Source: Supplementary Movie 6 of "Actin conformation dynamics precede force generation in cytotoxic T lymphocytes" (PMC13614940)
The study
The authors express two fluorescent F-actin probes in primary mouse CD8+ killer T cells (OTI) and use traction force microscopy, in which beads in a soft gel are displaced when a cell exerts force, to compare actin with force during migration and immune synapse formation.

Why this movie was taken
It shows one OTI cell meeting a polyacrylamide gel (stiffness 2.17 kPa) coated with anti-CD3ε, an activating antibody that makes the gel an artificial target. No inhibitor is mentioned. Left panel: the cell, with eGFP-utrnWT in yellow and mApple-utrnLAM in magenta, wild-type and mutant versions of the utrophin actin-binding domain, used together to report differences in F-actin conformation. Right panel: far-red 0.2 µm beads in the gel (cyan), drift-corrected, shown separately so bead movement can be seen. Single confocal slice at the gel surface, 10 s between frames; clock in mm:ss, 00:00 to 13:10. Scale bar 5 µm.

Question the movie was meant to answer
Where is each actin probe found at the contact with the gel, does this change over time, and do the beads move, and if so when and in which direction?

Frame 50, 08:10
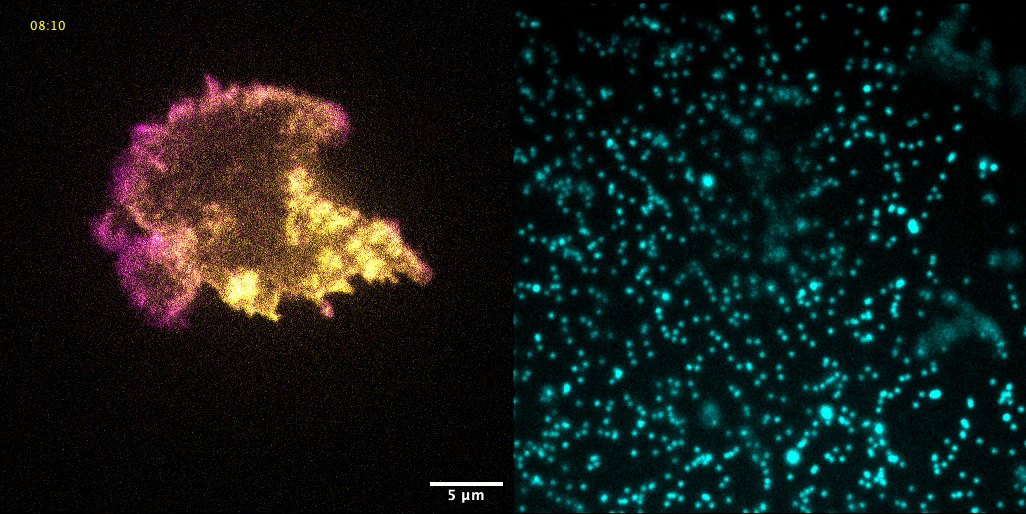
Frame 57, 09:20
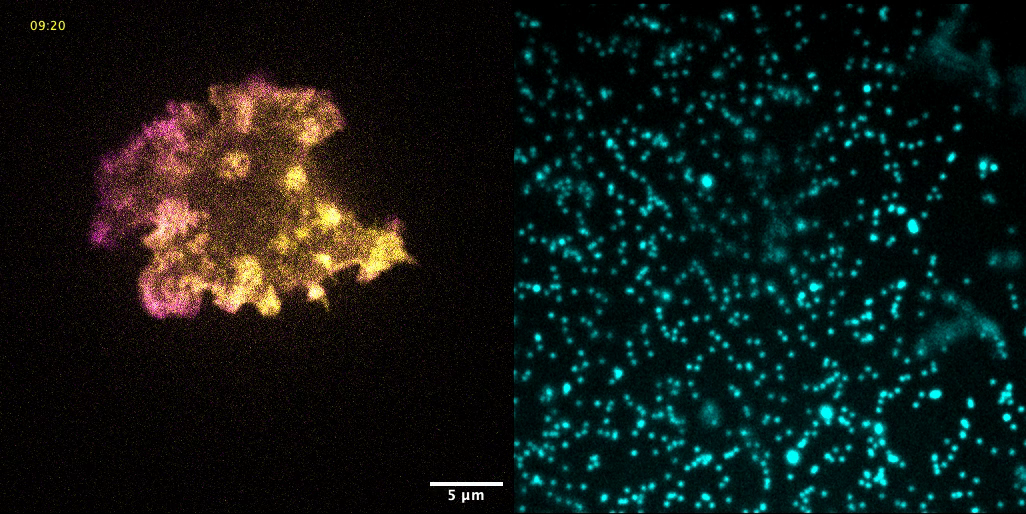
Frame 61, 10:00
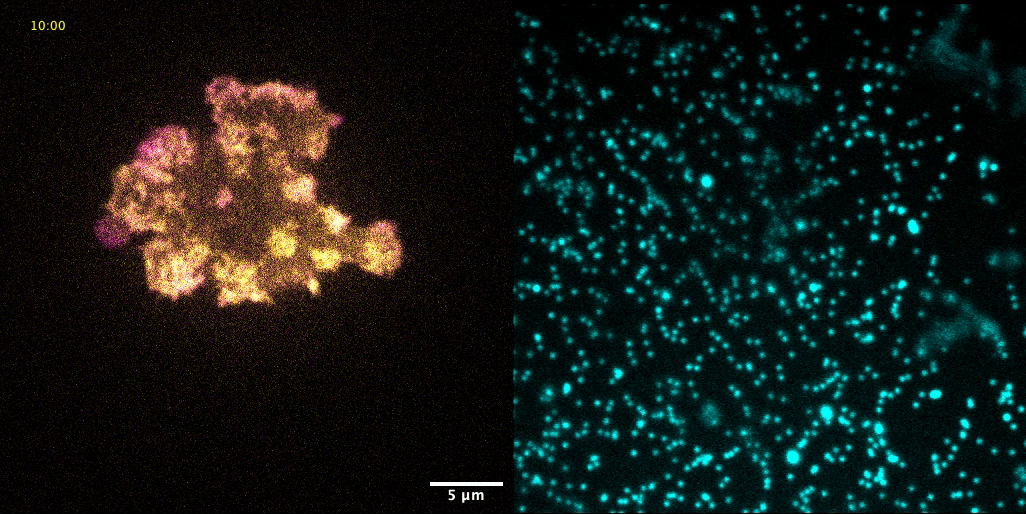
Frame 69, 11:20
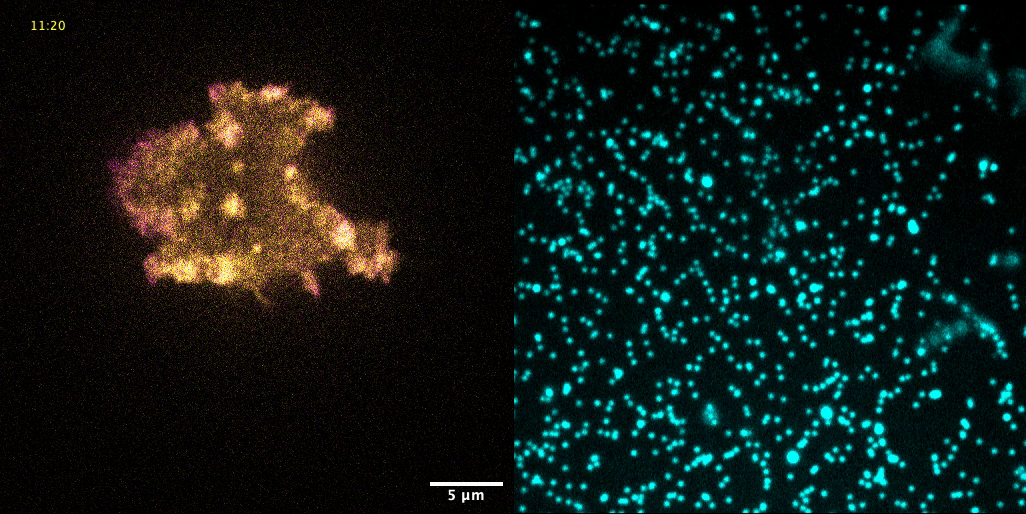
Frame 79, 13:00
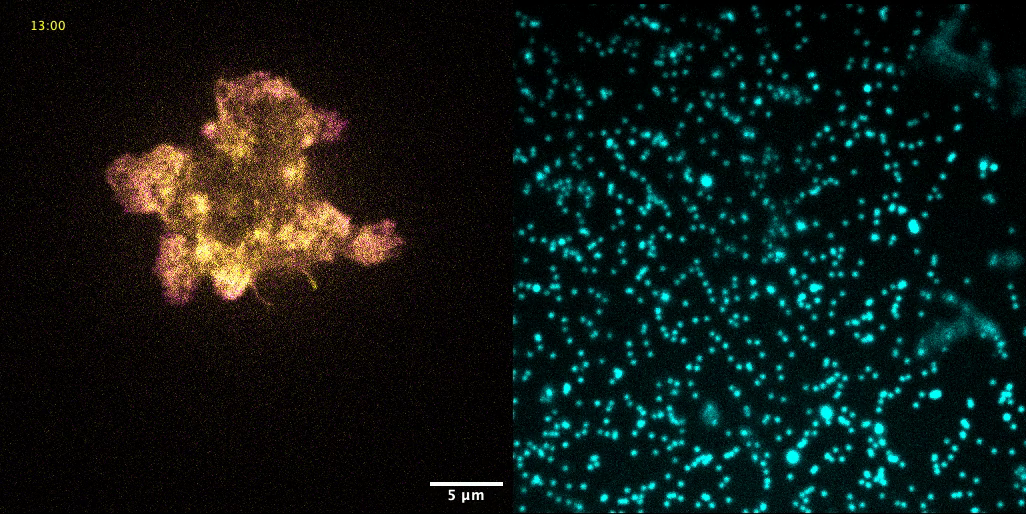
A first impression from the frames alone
Central F-actin foci stay put, and one site may be used twice. Seen: the focus that widens into a ring (08:20–09:50) and the later one (11:00–12:50) each hold position to well under a micron or so while lobes around them advance and withdraw. A small faint focus is visible at about the ring's old site from about 10:30 to 11:30, after the ring had closed. Established: synaptic actin networks generally flow inward, so passively carried fragments should drift. Inference: these are locally assembled structures attached to something fixed, such as the gel, a receptor cluster or an organelle, and a site may be reused. Podosome-like protrusion, endocytic cup and a granule- or centrosome-associated actin patch all remain possible.

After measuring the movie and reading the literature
Some killer T cell actin spots hold still
In one killer T cell on an antibody-coated gel, one long-lived actin spot in the middle of the contact held still for two minutes and another shrank to a still remnant, but spots nearer the edge moved and there is no good evidence that a site was used twice.

Two things cannot be tested with these files: what the spots are made by, since no receptor, WASP, Arp2/3 or organelle label exists, and whether other cells do this, since this is the only late anti-CD3 contact supplied.

When this killer T cell settles on an anti-CD3 gel it builds an actin ring, clears its centre, and after about eight minutes the ring breaks into lobes and round spots. The first reader said that central spots stay put while lobes move, and that one place may be used twice.

Stillness is partly confirmed. Of three central spots, one (B2, 10:50-12:50) clearly holds still, within 0.13-0.18 µm rms. A second (A) appears at about 08:20 and briefly opens into a ring. While large, its centre shifts about 0.9 µm in 90 seconds, outward; as a small remnant from 10:30 it is still, drifting 0.03 µm/min. The third (B1) lasts four frames, too few to judge. None of three spots nearer the edge held still: they moved 0.8-2.2 µm, though some of those tracks jumped. Actin elsewhere moved inward at 1.1-1.9 µm/min by kymograph, but earlier, not beside B2. The gel under the central spots moved at most 0.06 µm.

Reuse is not supported. The late spot at A's place is very probably the remnant of the first: contrast there stayed raised in every frame from 51 to 72. At frame 63, with a lobe touching, it was only as high as a quarter of other central points, so a gap of one frame cannot be excluded. B1 and B2 lie 0.85 µm apart, a single pair.

Cause is inferred. B1 went from nothing to bright in ten seconds, favouring assembly in place. The other two do not help: A first appeared where fragments of a moving arc arrived, and B2's flare fell on a jump in bead focus. The best reading is T-cell receptor foci held by fixed antibody. Foci built by WASP and Arp2/3 at receptor clusters, including on fixed anti-CD3 dots, are known (PMC4355629). Against it, the antibody covers the whole gel and that paper found none at central clusters. Protrusions like those of B cells on gels (PMC6599028) remain a serious alternative, but bead blur was not specific to the spots and traction there was low.

The paper describes recovery of central actin, not individual foci, in the passages read; a reviewer mentions central foci. Supplementary Fig. 3f stops at 300 s. Main figure images could not be opened.

Verdict: in one cell, one fixed spot and one fixed remnant; a new case of a known kind.

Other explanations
(1) Invadosome/podosome-like protrusion (about 35% as an overlapping subtype). For: round foci, brief ring, soft gel, central place, as in B cells (PMC6599028). Against: central bead blur (normalised detail about 1.0 before contact, about 0.5 later) is there at f30-48 before the foci and at off-focus sites; traction at A about 2-3.4 and at B about 0.4-1.8 versus 4-8 at lobes. No z-stack, so normal force is untested. (2) Fragments of the retracting arc that lodge and persist: about 25% for A, about 5% for B1. For: fragments reach A's place at f47-50. Against: A then grows and moves outward. (3) Endocytic cup or actin recovery at a release site: about 10%, no marker. (4) Centrosome- or organelle-linked patch: about 5%; several simultaneous foci at the gel surface argue against. (5) Focus, drift or noise making the foci: <5%; they persist many frames, but focus jumps (f42, 67-69, 76, 79) may alter brightness, including B2's onset and its dimming at f79.

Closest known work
Nearest: PMC4355629 (opened, passages): WASP/Arp2/3 foci at TCR clusters in primary T cells, including foci at immobilised anti-CD3 dots imaged live. Same: discrete synaptic foci on immobilised anti-CD3. Differs: CD4 cells, glass or bilayer, patterned ligand, foci absent from central clusters. PMC6599028 (opened, passages): central invadosome-like actin patches on antigen gels with traction microscopy; B cells, bead z-motion tied to patches. PMC6917489 (opened, passages): Arp2/3 foci in B-cell synapses with lifetimes and displacements; membrane sheets. PMC8966475 (opened, passages): mouse CTLs on anti-CD3 glass and about 1 kPa gels, central depletion and recovery, flow; no foci in passages returned. PMC10715734 (abstract only): centripetally moving foci in B cells. Tamzalit 2019 CTL protrusions: citation only, unread. Left as new: one CTL on an anti-CD3 gel with a still focus in the cleared centre.

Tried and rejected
Broad centroid tracking of A through f61-63 jumped to a lobe (false 2.5 µm move). Patch-correlation flow map gave no output, so local flow beside each focus at the same time is unmeasured; two kymograph ridges serve instead. Site A versus other central sites: percentile 0.75-1.00 over f51-72, at or above 0.95 in only some frames; not a test of reuse, because the site was probably never off. B1 to B2: one pair, no usable chance test. Bead blur and traction showed nothing focus-specific. LAM-first onset: 1 of 3 (B1 yes; A and B2 no); other structures also look pinker by eye at f61, so it may be partly frame-wide. Site memory rejected as a finding.

